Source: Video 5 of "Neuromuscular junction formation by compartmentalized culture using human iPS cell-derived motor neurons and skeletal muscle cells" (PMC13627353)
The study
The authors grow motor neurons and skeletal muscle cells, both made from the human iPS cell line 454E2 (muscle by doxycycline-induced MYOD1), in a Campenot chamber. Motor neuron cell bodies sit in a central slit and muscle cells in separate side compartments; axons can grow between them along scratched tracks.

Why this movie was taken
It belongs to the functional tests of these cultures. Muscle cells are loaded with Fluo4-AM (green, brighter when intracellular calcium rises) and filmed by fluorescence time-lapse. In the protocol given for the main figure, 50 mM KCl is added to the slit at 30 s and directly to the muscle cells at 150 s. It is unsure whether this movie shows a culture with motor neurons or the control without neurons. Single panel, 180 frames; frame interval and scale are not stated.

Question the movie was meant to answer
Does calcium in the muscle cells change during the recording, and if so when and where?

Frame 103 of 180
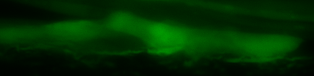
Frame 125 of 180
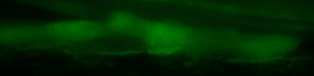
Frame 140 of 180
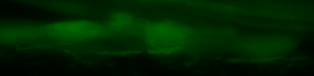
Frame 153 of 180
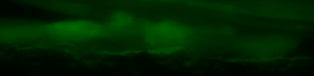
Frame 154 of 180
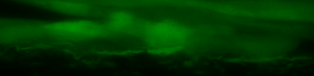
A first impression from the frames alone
The abrupt response does not redraw the outline of the slow-transient cell, so the band may have been refractory and overlapping cells may supply much of the later signal. Seen: at frames 103-113 the bulge, arch, swelling and far bulge form one continuous bright shape. At frames 155-165 the swelling lights as a block with a steep side, the bulge lights as a separate round body, the arch no longer stands out and the far bulge stays dimmer than in the slow transient. Inference: the swelling seen in the two events may not be the same cell. The band cell may respond weakly because its store is partly depleted or its channels are inactivated after the long transient, while a cell above or below it responds strongly. The earlier notes treat the swelling as one responder in both events, which would then be wrong. Uneven potassium delivery and widefield blur are alternatives.

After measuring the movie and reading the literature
Slow and potassium-evoked calcium maps do not match
In this movie and four others, the part of a muscle cell that brightens most during a slow calcium rise is not the part that brightens most when potassium is added later, and here some of the mismatch is probably light from overlapping cells.

Two calcium events cross the same strip of cultured human muscle: a slow one in a single band-shaped cell, peaking near frame 108, and an abrupt field-wide one from frame 154, matching direct potassium addition. The first reader saw that the second does not redraw the outline of the first. That is confirmed in this cell: the maps correlate at only 0.35, against 0.96-0.99 between parts of the slow event, and the relative response falls from 1.75 at the small bulge to 0.53 at the far bulge.

The explanation is less secure. The decisive tests were unavailable or mixed. No method separated the light sources reliably. Fine texture of the slow map returns in the swelling (gain 0.74-0.90), and the swelling's dark-facing lower edge is stronger in the potassium event (about 1.15), so the swelling may be largely the same cell in both. The mismatch also appears in all four other movies with a slow responder, including a fairly separate cell in Video 1. It therefore does not by itself show overlap.

Overlap is best supported at the arch. The arch brightens more than before, but the hollow below and the layer above rise equally, its edges nearly vanish, and its texture gain is 0.11-0.13. The steep side of the swelling appears before potassium, so shape change contributes. I put overlap at about 75% for the arch and hollow, and 45% as the main source of swelling light; unequal response within one cell is an equal rival.

Refractoriness is untested. The band's clean edges rose about 0.6, but the silent left cell rose 0.54-0.83. In Videos 1, 2, 3 and 6, 8 of 9 slow cells responded to potassium less than their median neighbour when scaled to the level just before it, but only 4 of 9 when scaled to the original baseline, and 0 of 4 in Video 1. Cells were chosen after looking. Stores, channels, dye ceiling and cell identity cannot be told apart.

The passages read report responders, non-responders and a response of all cells to direct potassium, from hand-drawn regions. Supplementary Figure S3B plots cell 5 with a larger potassium rise than slow rise; the far-bulge edges show the opposite, but the authors' region is unknown. Main Figure 5 could not be opened. Contamination by overlapping cells is known (PMC5823956), and potassium-induced failure of muscle excitation too (PMC8730720). What remains is a caution about reading one trace per cell, and a weak lead that needs confocal imaging and a caffeine test.

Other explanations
1. One cell with unequal gain along its length (thickness, local potassium delivery, local calcium handling): about 45% as the main cause at the swelling. For: swelling texture and lower edge return; mismatch in 4 of 4 other slow cells; KCl rise tracks pre-KCl brightness in the slow mask, r = 0.94; far bulge rises later (154.76 vs 154.2). Against: hollow and top layer outside the band rise equally.
2. Band partly refractory: about 30% as a contributor. For: band-edge rise fell from 1.8-2.1 to 0.62-0.66; 8 of 9 slow cells elsewhere weaker by pre-KCl scaling. Against: 4 of 9 by baseline scaling, 0 of 4 in Video 1; one slow cell in Video 2 rose 1.02; here the silent left cell rose 0.54 at its left end and 0.83 in its main part, so the band is not unusually weak. Part of the pre-KCl effect is a higher denominator. The test needed (caffeine or thapsigargin) cannot be run on movies.
3. Shape change: a real minor contributor, frames 113-140; cannot make the field-wide rise.
4. Dye ceiling or calcium still raised: possible in Video 3 (pre-KCl 1.87 times baseline) and 6 (1.58), not for Video 2 spot (357,10), 1.08.
5. Intrinsic cell type or health differences: not excluded.

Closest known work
Nearest, opened: PMC5823956 (FISSA): light from out-of-focus and overlapping cells contaminates an ROI and can be unmixed; same problem, but neurons and two-photon. PMC8730720 (opened): raised potassium depolarises adult mouse fibres and excitation-contraction coupling fails, mainly by sodium-channel inactivation, with at most modest inactivation of release; a mechanism lead, different preparation. PMC13627353 (source, passages opened): same movies, one trace per cell, no map comparison. PMC7712960 (opened): iPSC myotubes and NMJ; no matching passage found. PMC5593883 (not opened): optogenetic calcium transients in C2C12. Left as new: only the within-cell comparison of slow and KCl maps (5 of 5 movies with a slow cell, this one included) and the 8 of 9 / 4 of 9 count.

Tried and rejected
My first report gave 80% to overlap; lowered after checks. It pooled several spots per cell and cited three weak 'strong slow responders'; one, Video 2 (454,94), rose only 0.54, below the 0.6 cut, and is now counted as non-slow. NMF (5 and 7 parts) not used as proof. Temporal NNLS not identifiable. Joint texture regression in the far bulge gave a negative band gain (-0.5 to -0.6), a collinearity failure; bulge and arch controls reached only r 0.68-0.81. Automatic peaks: Spearman -0.73 (Video 1), -0.63 (Video 2), +0.15 here; Videos 3, 4, 6 had only 3-4 points. The apparent 'broad sheet' remainder depends on uniform 0.42 gain and is not evidence by itself. Drift, clipping, repeated frames rejected.

